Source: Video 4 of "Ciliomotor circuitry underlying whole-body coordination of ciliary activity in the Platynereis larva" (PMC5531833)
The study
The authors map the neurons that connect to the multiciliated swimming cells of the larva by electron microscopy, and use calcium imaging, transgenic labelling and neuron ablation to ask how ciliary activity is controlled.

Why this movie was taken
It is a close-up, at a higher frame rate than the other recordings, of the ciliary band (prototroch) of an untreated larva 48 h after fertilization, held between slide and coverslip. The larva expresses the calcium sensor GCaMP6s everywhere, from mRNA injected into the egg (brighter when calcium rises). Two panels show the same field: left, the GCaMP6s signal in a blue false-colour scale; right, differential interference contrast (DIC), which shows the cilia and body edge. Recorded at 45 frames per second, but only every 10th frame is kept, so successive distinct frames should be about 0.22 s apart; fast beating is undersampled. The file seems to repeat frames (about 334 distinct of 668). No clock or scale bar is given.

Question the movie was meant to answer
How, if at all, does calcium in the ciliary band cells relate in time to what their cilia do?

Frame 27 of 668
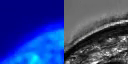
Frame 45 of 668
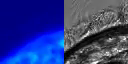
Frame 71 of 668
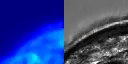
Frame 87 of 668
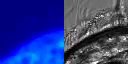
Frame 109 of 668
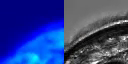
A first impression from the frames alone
The same end of the band may close first and open last. Seen in frames: while closing, cilia at the lower end are already folded when those toward the crest still stand (clearest at 647, also 20 and 343). While opening, the lower end is still folded when the crest end has lifted (667; 419 and the first tuft at 77 point the same way). A travelling command or spreading mechanical wave would not by itself make one end lead closure and lag release. Inference: cells at that end may have a lower arrest threshold, stronger motor input or slower calcium clearance. This differs from the random staggering suggested in the notes. Against it: the ninth release began at two separate sites, and curvature or focus at that end could hide standing cilia.

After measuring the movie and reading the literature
One end of ciliary band often arrests longer
In one worm larva, cilia at one end of the filmed stretch of swimming band folded first in 7 of 11 pauses and restarted last in 4 of 11; in the remaining pauses the order could not be resolved, and the cause is untested.

What could not be tested comes first. There is one larva, one stretch of band and an undersampled movie; no other movie gives a comparable view, and no cell can be matched to the wiring map. The cause is therefore open.

The larva stops swimming by folding its band cilia while calcium rises. The first reader proposed that the lower end of the filmed band folds first and restarts last. I scored eight positions in every distinct frame, each against its own beating and arrested levels.

Closing is the stronger half. In 7 of 11 arrests a frame catches lower cilia folded with crest cilia active, most plainly f101, f407 and f647; the other four close between samples. Release is weaker: 4 of 11 show the lower end still folded (f283, f537/539, f605, f667), mostly in the lowest sectors near the picture edge; the rest are too fast or too faint to order. Brief lifts at f317, f363, f417/419 and f595 favour the crest. Across frames around arrests that are part folded, 26 of 28 have the crest more active; the exceptions are f65 and f665, and the corner sector also disagrees at f319 and f529. These frames are not independent. Full-beat and full-arrest frames show no bias. The lower end is folded about one sample longer per arrest, 0.24 s by the stated rate or 0.6 s by the published scale bar, which disagree.

Calcium does not supply the cause. At the lower end it is smaller, rises level or slightly later in most arrests, and falls at about the same time, although poor signal there limits the test. Unequal motor input is possible, since MC synapses vary from 3 to 25 per band cell. Wave mechanics is nearly as likely: the published kymograph suggests waves of opposite slope just after release. I give a positional difference 45% and wave mechanics 35%.

The paper partly holds the result. The Fig. 1H inset, from this recording, plots one arrest in which one end quiets first and the release edge slants the other way; the passages read do not comment on it, and the orientation of its line is my inference. The nearest other papers opened do not describe it in the passages read. What remains new is a tally over eleven arrests in one larva. The full-rate recording in several larvae would decide.

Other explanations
(1) Wave mechanics (about 35%): the last strokes before closure and first after release start from different places. For: spaced tufts in transition frames (f17, f19, f207, f517, f537); Fig. 1H inset suggests stripes of opposite slope just after release. Against: one fixed wave direction does not predict opposite orders, and closure in the inset spans several beats. Test needed: full-rate movie; not available.
(2) Beats entering from beyond the right frame edge (about 10%): fits right-edge residual activity at f23, f67, f99. Against as sole cause: inner sectors 11 of 11 around arrests, though nearly all closings or lifts.
(3) Visibility, focus or edge effects (about 10%): argued against by unbiased control frames and upright lower cilia at f35, f133, f379, but the release evidence rests largely on the lowest sectors, so it is not excluded for opening.
(4) Random staggering: unlikely for closing and lifts (26 of 28 mixed frames around arrests, not independent); cannot be excluded for release, 4 of 11 resolved.

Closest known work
Nearest: PMC5531833 (opened; source). Same recording; Fig. 1H inset plots one arrest with graded closure and oppositely slanted release, undescribed. New here: the tally over eleven arrests (7 closing, 4 release) and the crest-biased brief lifts. 
PMC7017327 (opened passages; review): extent and duration of arrests vary with species and stage; no order along a band in passages read. 
PMC11412693 (opened passages): prototroch beat frequency and arrests; no order along the band in passages read. 
PMC5498132 (not opened; Insight on the source). 
Searches 22, 23, 28, 29, 37 found no other match; older electrophysiology is largely outside this collection.

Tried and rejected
Rejected: repeated frames among those decoded (334 distinct), body drift (only f313 jumps), general bias of the score (controls near zero), dependence on one score (texture score agrees in sign). Looked for, not found: earlier, larger or slower calcium at the lower end. Inconclusive: orientation of the Fig. 1H line; repetition in Videos 1-3. Not run: full-rate timing, cell-by-cell calcium, synapse matching, second larva (data not available here). Checks failed (syntax; folder not yet opened).

